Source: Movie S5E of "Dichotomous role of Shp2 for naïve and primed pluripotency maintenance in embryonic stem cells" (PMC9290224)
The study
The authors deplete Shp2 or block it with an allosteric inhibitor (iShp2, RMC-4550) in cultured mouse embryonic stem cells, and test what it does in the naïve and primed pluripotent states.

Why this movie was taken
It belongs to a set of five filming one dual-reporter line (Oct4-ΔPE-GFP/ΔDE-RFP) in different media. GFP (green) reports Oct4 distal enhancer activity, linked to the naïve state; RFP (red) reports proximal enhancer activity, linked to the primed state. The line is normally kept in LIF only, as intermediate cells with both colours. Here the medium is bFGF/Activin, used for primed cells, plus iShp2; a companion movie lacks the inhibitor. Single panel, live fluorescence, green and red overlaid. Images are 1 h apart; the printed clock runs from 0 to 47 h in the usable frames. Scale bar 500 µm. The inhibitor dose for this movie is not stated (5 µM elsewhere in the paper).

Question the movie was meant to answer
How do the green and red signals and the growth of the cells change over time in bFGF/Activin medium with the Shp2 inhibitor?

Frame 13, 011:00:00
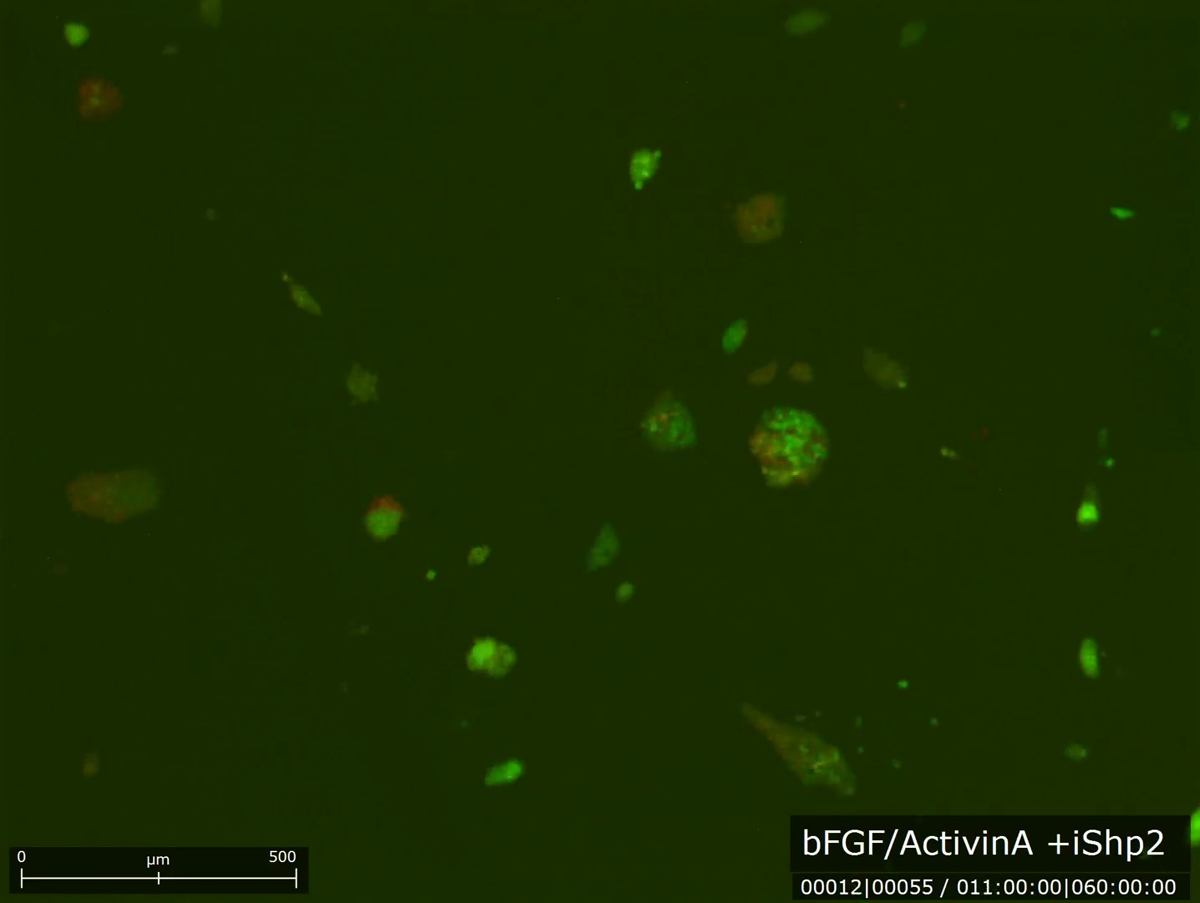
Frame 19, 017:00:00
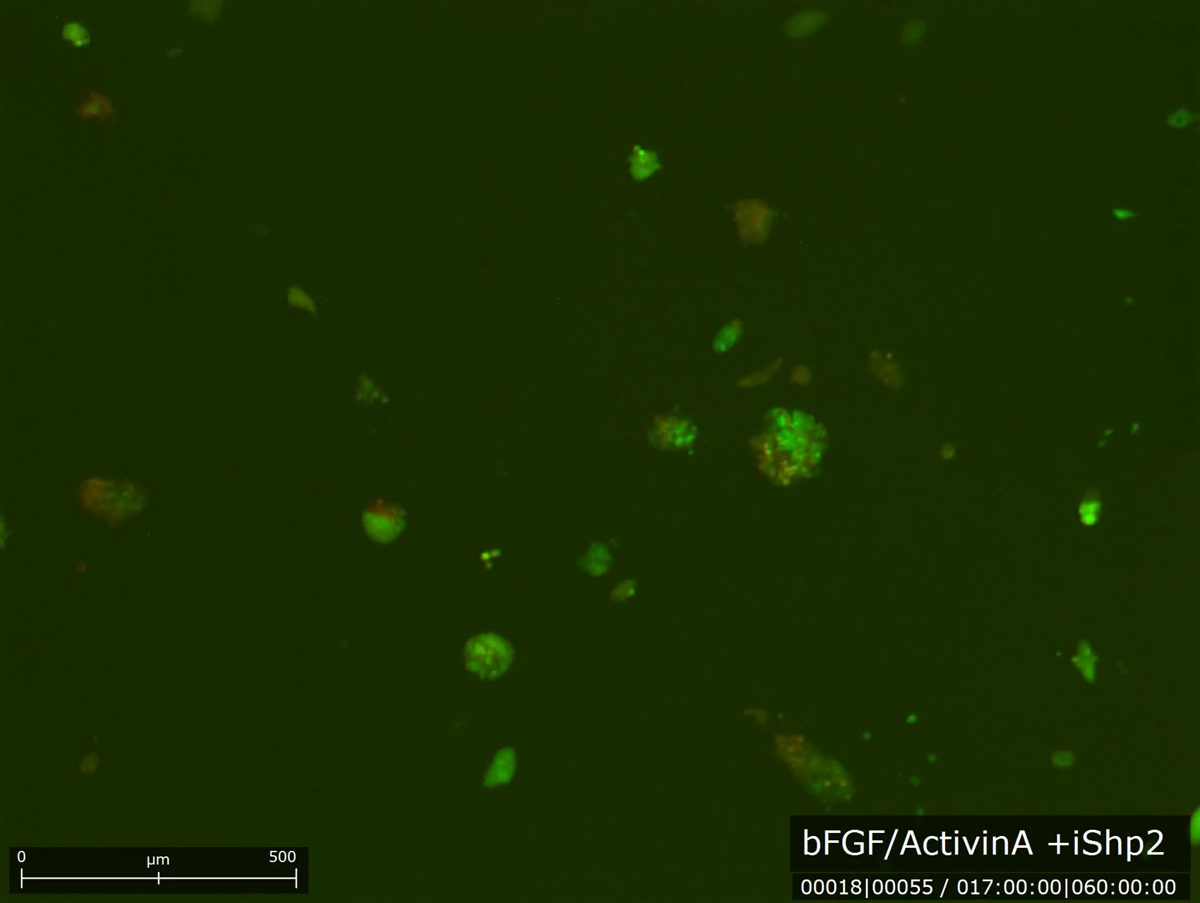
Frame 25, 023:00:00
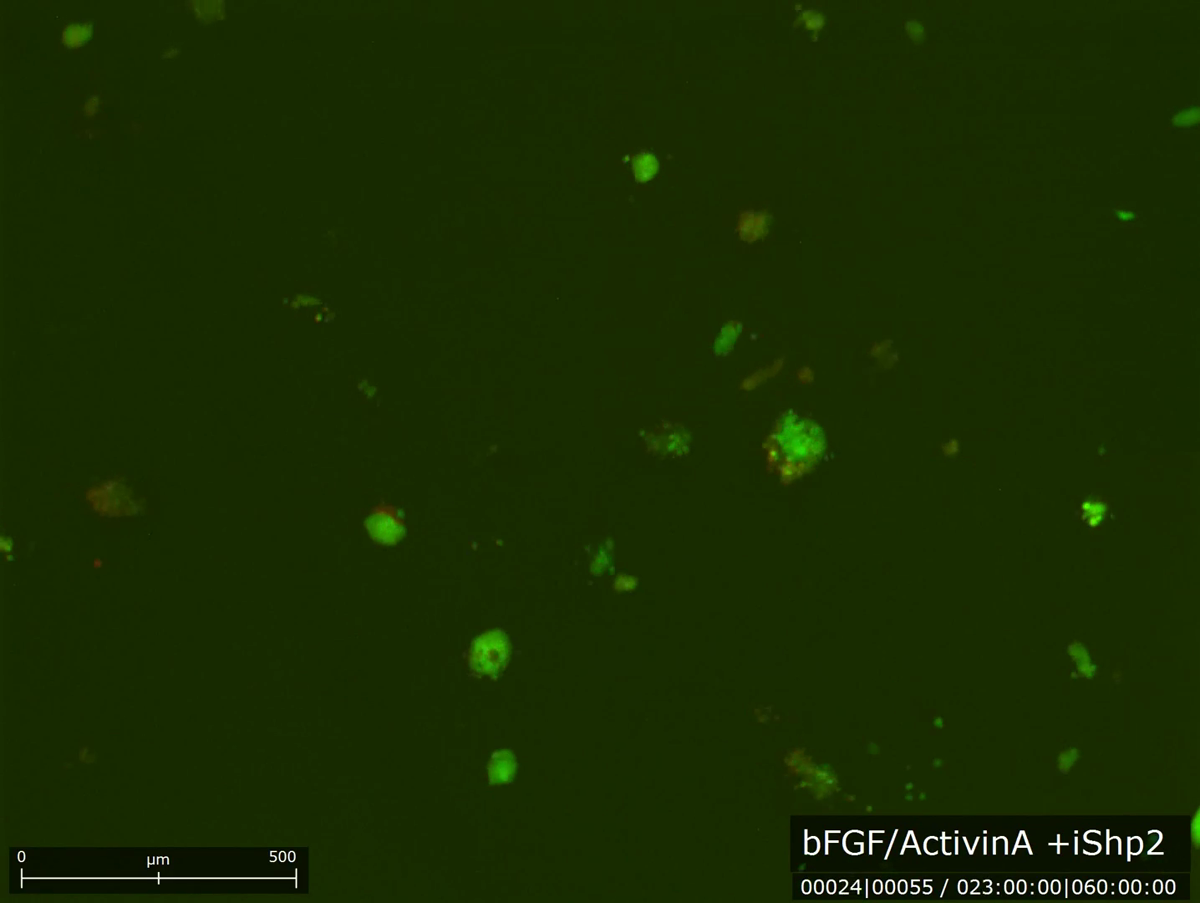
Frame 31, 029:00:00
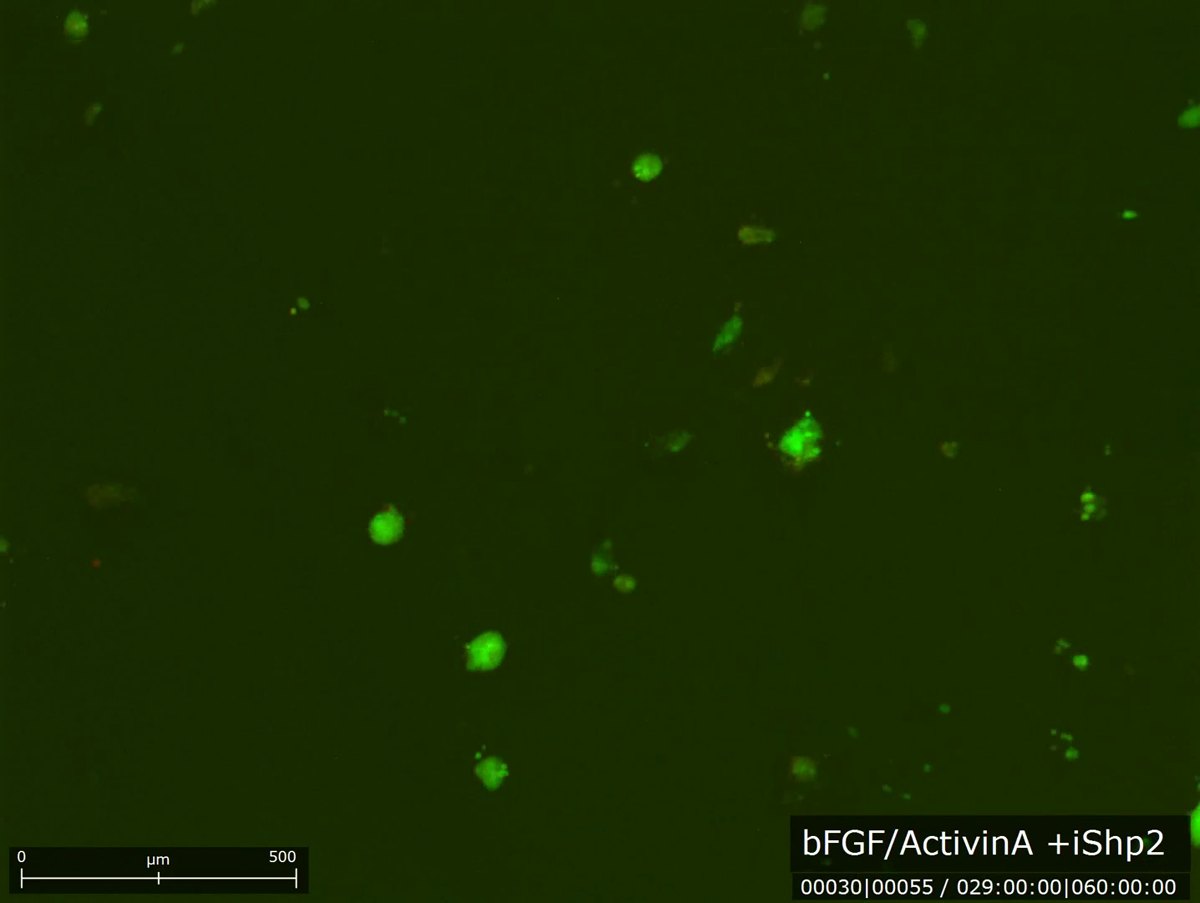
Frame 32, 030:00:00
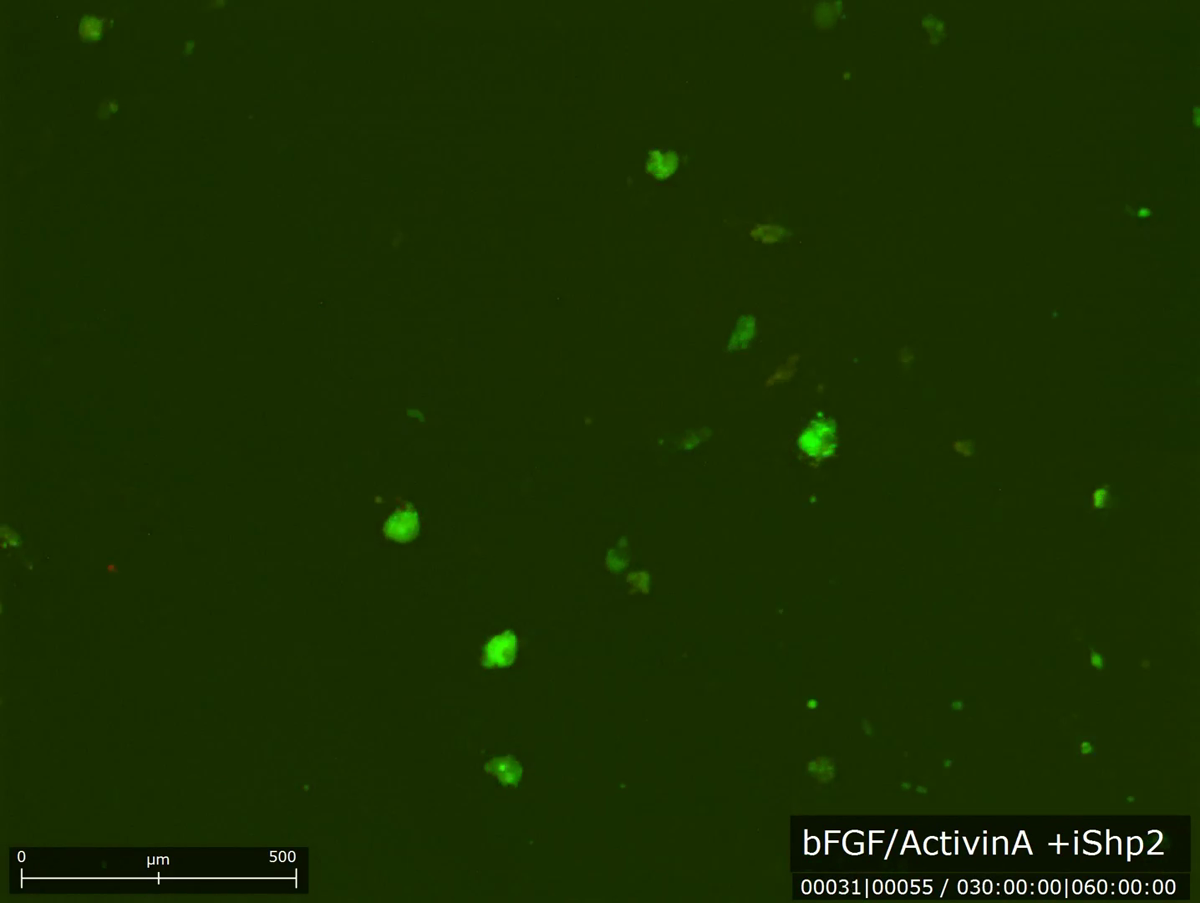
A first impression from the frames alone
RFP-containing cells vanish from mosaic colonies while touching GFP-rich neighbours persist. Seen: the mixed-signal side of the largest colony roughens, becomes speckled and is lost, leaving a GFP-rich core. The RFP-rich cap thins to a trace over a GFP-rich body that keeps gaining signal. Both cell types share medium, inhibitor and colony, so a uniform toxic effect does not easily explain the selectivity. By inference, proximal-enhancer users may depend more on FGF-Shp2-ERK survival signals, may be outcompeted by neighbours, or may have a generally low apoptotic threshold, as reported for primed cells. Reporter switching within surviving cells could add to the pattern. The inhibitor-free companion keeps most of its RFP, but that is one field per condition.

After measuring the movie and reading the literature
Red primed-type stem cells vanish, green ones outlast
In the two mixed mouse stem-cell colonies named, grown with a Shp2 blocker, the red (primed-type) part disappears by about 30 hours while the green (naive-type) part remains, but red-rich colonies with no green partner are lost as well, with or without the blocker.

What could not be tested comes first: there is no nuclear marker, death marker or single-cell track, and one field per condition. The cause is therefore inferred.

These stem cells carry a green lamp for the naive-state Oct4 enhancer and a red one for the primed-state enhancer. The reader saw red parts of mixed colonies disappear beside lasting green parts. In both named colonies this is real. In the largest, red-dominant area falls from 1622 px (frame 13) to 118 (frame 31), while green-dominant area stays near 1550; in the capped colony red falls from 491 to 38 while green doubles. Most of the loss precedes the stage jump at frame 32.

'Persist' is too strong as a general rule. A third mosaic loses both colours, and the largest colony's green core halves by the end, so green lasts to the end in only 1 of 3.

Green neighbours are not required for red loss. Red colonies without a green part are lost in 6 of 6 cases with inhibitor, 4 of 4 in bFGF/Activin alone, and 0 of 6 in LIF only. Loss in LIF-free primed medium thus does not depend on the inhibitor. Nor can I show that the inhibitor hastens it: by 30 h the wider count gives 8/12 versus 2/4 but the stricter one 3/6 versus 2/4. Extra loss of less-red colonies with inhibitor (9/17 versus 4/18) is only suggestive. Red-rich colonies start dimmer, and correcting for that weakens the association.

Part of the change looks like switching: the body under the cap and another mixed colony lose red while keeping most of their area. Single mosaics in LIF+2i and LIF+CHIR+iShp2, 1 of 3 each by rule, also lose red and keep green, although the others vanish whole. LIF+2i has a MEK inhibitor and no Shp2 inhibitor, so a shared ERK block is a plausible, untested cause. In LIF only, 4 of 4 mosaics go the other way.

The paper already plots the population result, an RFP slope of -0.016 with inhibitor and unchanged green, and calls Shp2 inhibition unfavourable for proximal-enhancer cells. I found no colony-level account there; Fig. S4 was not available. Selective removal of more advanced cells and a low death threshold in primed cells are known. What is left as new is a small colony-level count: a new instance of a known kind. Sorted red cells alone and mixed, tracked with a death marker, would decide between death, switching and competition.

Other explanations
1. Contact-dependent competition. For: red flank lost beside surviving green in 2 of 3 mosaics. Against: 6 of 6 red colonies without green partner are lost too. No test here compares rates in contact and alone with enough colonies (3 versus 6), and separated colonies lie 19-219 px from green, so diffusible signals are not excluded. About 12%.
2. Pure reporter switching. For: cap body and third colony; some red colonies turn partly green before they are lost (y301 x291: 78 green pixels at f30; y218 x758: 44). Against: largest colony loses about 60% of its area by f31, with fragments; y489 x125 and y384 x763 have no green-dominant pixel at f30. About 13% as sole cause; a likely contributor.
3. Uniform toxicity with sheltered centres. For: GFP-rich colonies also fail, 1 of 3 mosaics loses most of its green. Against: cap lost beside a body gaining green; in bFGF/Activin alone R/G above 0.7 lost 4/4 versus 4/18 (p 0.010). About 12%.
4. Imaging artefact. Most loss precedes the stage jump; red rises in LIF only. About 3%.

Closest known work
Nearest opened: PMC9290224 (source). Same: RFP falls while GFP does not differ with iShp2 in bFGF/Activin. New here: colony-level counts only.
PMC4725202 (opened, passages): time-lapse of serum/LIF ESCs put in embryos; cells that had begun to differentiate (Rex1-low) are eliminated by apoptosis. Same: more advanced cells lost selectively. Differs: embryo host, caspase shown, no Shp2 block. It cites Sancho 2013 for competition only after the primed state (not opened).
PMC4197944 (opened, passages): primed cells have a low apoptotic threshold, controlled through BIM by microRNAs. Differs: Dicer loss, no mosaics.
PMC5756365 (opened, passages; abstract in search): ERK central to EpiSC self-renewal. No mosaic imaging seen.
PMC5543144 (opened, passages): model of serum/LIF versus 2i subpopulations; context only.
PMC13179131 (not opened, abstract): competition in mosaic gastruloids limited to the primed-to-gastrulation window.

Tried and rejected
Initial R/G against area kept, all colonies: weak (rho -0.34, p 0.07 with inhibitor; -0.26, p 0.24 without). Fragment counts and red texture as death measures: uninformative. My earlier reading that the inhibitor hastens red-rich loss: withdrawn (3/6 versus 2/4). My earlier reading that red and green parts grow side by side in LIF only: it rested on one hand-picked colony; in 4 of 4 rule-based LIF mosaics green falls and red rises, so LIF does not argue against competition. The idea that the inhibitor-free companion spares RFP-rich cells: rejected, 4 of 4 lost. Literature search for an Oct4 DE/PE mosaic-colony precedent: none found.

